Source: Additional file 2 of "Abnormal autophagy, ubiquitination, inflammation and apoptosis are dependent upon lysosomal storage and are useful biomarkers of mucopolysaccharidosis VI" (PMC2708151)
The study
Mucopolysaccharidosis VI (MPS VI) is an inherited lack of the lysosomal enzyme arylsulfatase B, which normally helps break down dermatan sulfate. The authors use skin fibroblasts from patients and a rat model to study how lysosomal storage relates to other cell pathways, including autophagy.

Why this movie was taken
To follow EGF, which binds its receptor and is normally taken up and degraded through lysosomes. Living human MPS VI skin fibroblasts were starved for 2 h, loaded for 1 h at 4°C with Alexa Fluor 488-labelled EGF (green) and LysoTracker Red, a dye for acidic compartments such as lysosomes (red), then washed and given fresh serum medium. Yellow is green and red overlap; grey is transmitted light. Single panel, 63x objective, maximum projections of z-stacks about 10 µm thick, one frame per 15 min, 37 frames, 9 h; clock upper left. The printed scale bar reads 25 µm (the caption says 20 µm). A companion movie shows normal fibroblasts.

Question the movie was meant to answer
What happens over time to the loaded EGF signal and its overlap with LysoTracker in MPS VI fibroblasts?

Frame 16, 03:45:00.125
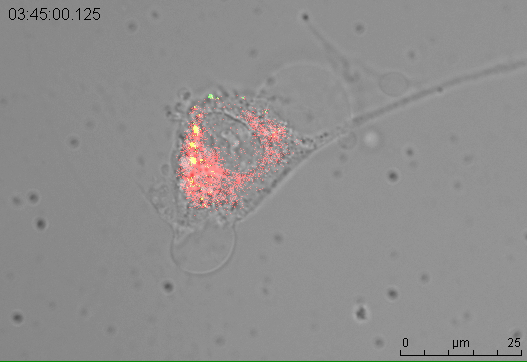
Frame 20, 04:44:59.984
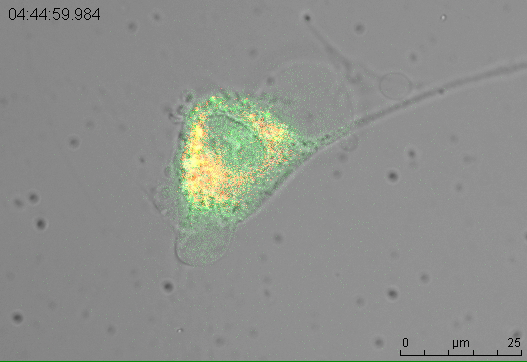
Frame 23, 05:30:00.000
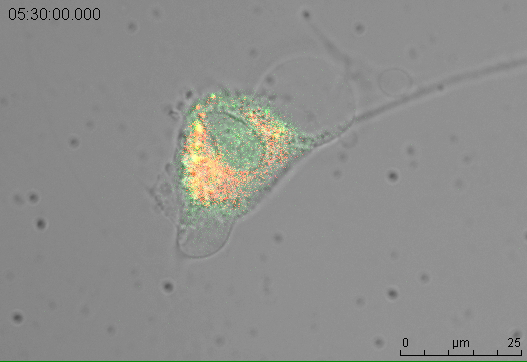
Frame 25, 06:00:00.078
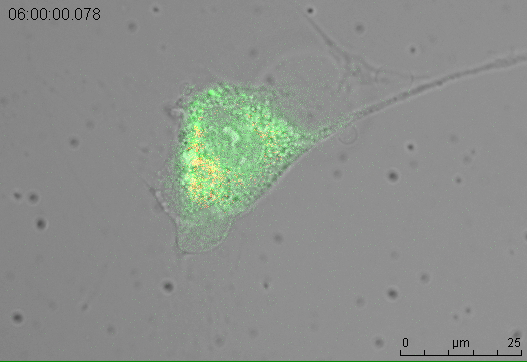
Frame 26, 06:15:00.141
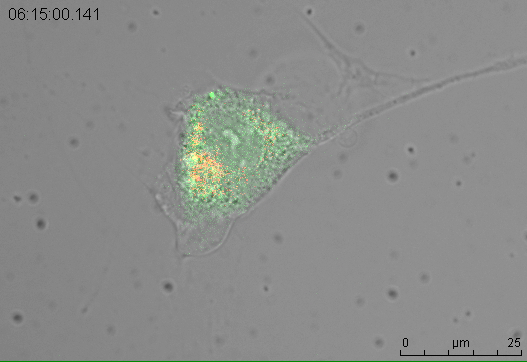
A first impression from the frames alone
A marginal EGF compartment loses LysoTracker overlap but keeps its ligand for hours. The frames show this spot overlapping LysoTracker in the early hours, then EGF-dominant from about 3 h 45 min. It stays compact and nearly fixed, and is one of the few EGF signals still clear at 8 h 45 min, when haze is minimal. LysoTracker remains detectable in the perinuclear mass at the same times, so a cell-wide loss of dye does not easily explain the local loss. Inference: one lysosome or late endosome may have lost acidity or become damaged, so its hydrolases no longer digest EGF. If so, retention in this disease could come partly from a few failed organelles as well as from uniform slowing. Alternatives are ligand in a peripheral non-degradative endosome, a surface aggregate, or LysoTracker below threshold at this depth.

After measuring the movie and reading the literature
EGF spot is real; dye-loss claim is unreliable
In one MPS VI cell a tiny EGF spot really persists for nine hours, but its apparent loss of the acid dye is matched by other weakly stained places in the same cell and is confused by a red channel that runs one frame late from frame 20.

Tests that would settle this cannot be run: raw z-planes, a pH probe, LAMP1 or galectin-3 staining, and an acid wash are not available. Everything below concerns one spot in one MPS VI cell.

EGF is normally taken up and destroyed in acidic lysosomes. The first reader saw a spot at the cell's upper edge that lost LysoTracker but kept its ligand, and proposed a failed organelle.

The spot is seen. It is present in 28 of 28 frames from frame 10, moves with stage jitter, and is the only compact late EGF peak in this cell. The one normal cell has no EGF spots in frames 10-20. General EGF retention in MPS VI is already in the paper.

The red fall is also seen, but is incomplete: in frames 16-19, 32-52% of spot pixels remain red-positive. It does not need a local failure. Among non-overlapping patches that began equally red, 41-52% of rim patches and 24-38% of whole-cell patches fell at least as far in frames 16-19, and in frames 30-36 the spot was at least as red as 93-100% of them. The reader argued that surviving perinuclear dye rules out a cell-wide cause. That comparison is weak: the mass is saturated and probably thicker (inference).

From frame 20 the merge cannot be trusted. Frames 19 and 20 carry the same red image (4956 of 4956 pixels). Afterwards red movement fits the previous frame's green better in 16 of 17 transitions; earlier the same-frame fit was better in 11 of 12. Red is thus about 15 min late.

Measurements against my reading: the drop in frames 16-19 precedes the offset, so the offset does not cause it. The spot fell relative to the perinuclear mass (ratio 1.07 to 0.43, then 0.08 in frames 24-26). Corrected, 6 of 17 late frames show no red at the spot while the cell has some. With looser matching the spot is in the lowest 12-18% of whole-cell patches in frames 16-19. The better centring of corrected red is not specific to the one-frame lag. Bleed-through is not excluded.

I put a specific failed organelle at 6%. Peripheral lysosomes are already described as less acidic, so a modest true difference would be ordinary. Why the dye fades is untested.

The by-product is a caution for these two movies only: red is one frame late from frame 20 here, and in the normal-cell movie it alternates between two images through frames 3-18. How this arose is unknown. It does not bear on the separate fixed-cell EGF images in Fig. 1F.

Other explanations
1) One organelle lost acidity or was damaged. For: the drop relative to the perinuclear mass in frames 16-19 and the 6 of 17 late frames without red. Against: matched patches fall as far; red returns in frames 29-33. No pH, LAMP1 or galectin-3 test exists. About 6%.
2) Ordinary peripheral, less acidic lysosome or endosome. For: peripheral lysosomes are reported less acidic (PMC12864862). Against: 0.88 of spot pixels were red early. It overlaps with the best explanation and may contribute, about 25%; not testable here.
3) Surface or extracellular EGF aggregate, with red from projection or bleed-through. For: edge position, near-immobility, slow shrinkage. Against: weak red recurs and varies with the cell. About 15%; needs acid wash or z-planes, neither available.
4) Hot pixel or compression artefact: rejected, it moves with the stage.
5) Bleed-through alone: weakened, because bright spot green coexists with zero red in 6 of 17 late frames; not excluded early.

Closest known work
Nearest opened: PMC2708151 (source; passages, Methods, Figs 1 and 3). Same: EGF persists longer in MPS VI fibroblasts. Different: no single-organelle or acidity claim. What is left as new is one unexplained persistent spot in one cell, plus the channel fault, which is a data problem.
PMC12864862 (opened, selected passages): perinuclear lysosomes more acidic than peripheral ones; different cells, no EGF or storage disease.
Not opened, seen only as abstract openings: PMC9562898, delayed EGFR degradation in myotonic dystrophy fibroblasts; PMC8523161, removal of damaged lysosomes; PMC7254985, LysoTracker photostability described as worrisome.

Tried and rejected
Hot pixel: rejected. Treating red and green as simultaneous after frame 20: rejected. Using better red centring at the spot as proof of the correction: withdrawn, since other lags give 0.09-0.19 against 0.20. Comparing only with the perinuclear mass: kept as evidence against me, but it is saturated; matched patches preferred. Overlapping patches were replaced by non-overlapping ones. Red-negative spots in the normal cell: discarded, its red images are recycled. EGF decay rate at the spot: not measurable, green scaling changes at frame 20. A check failed on an import.

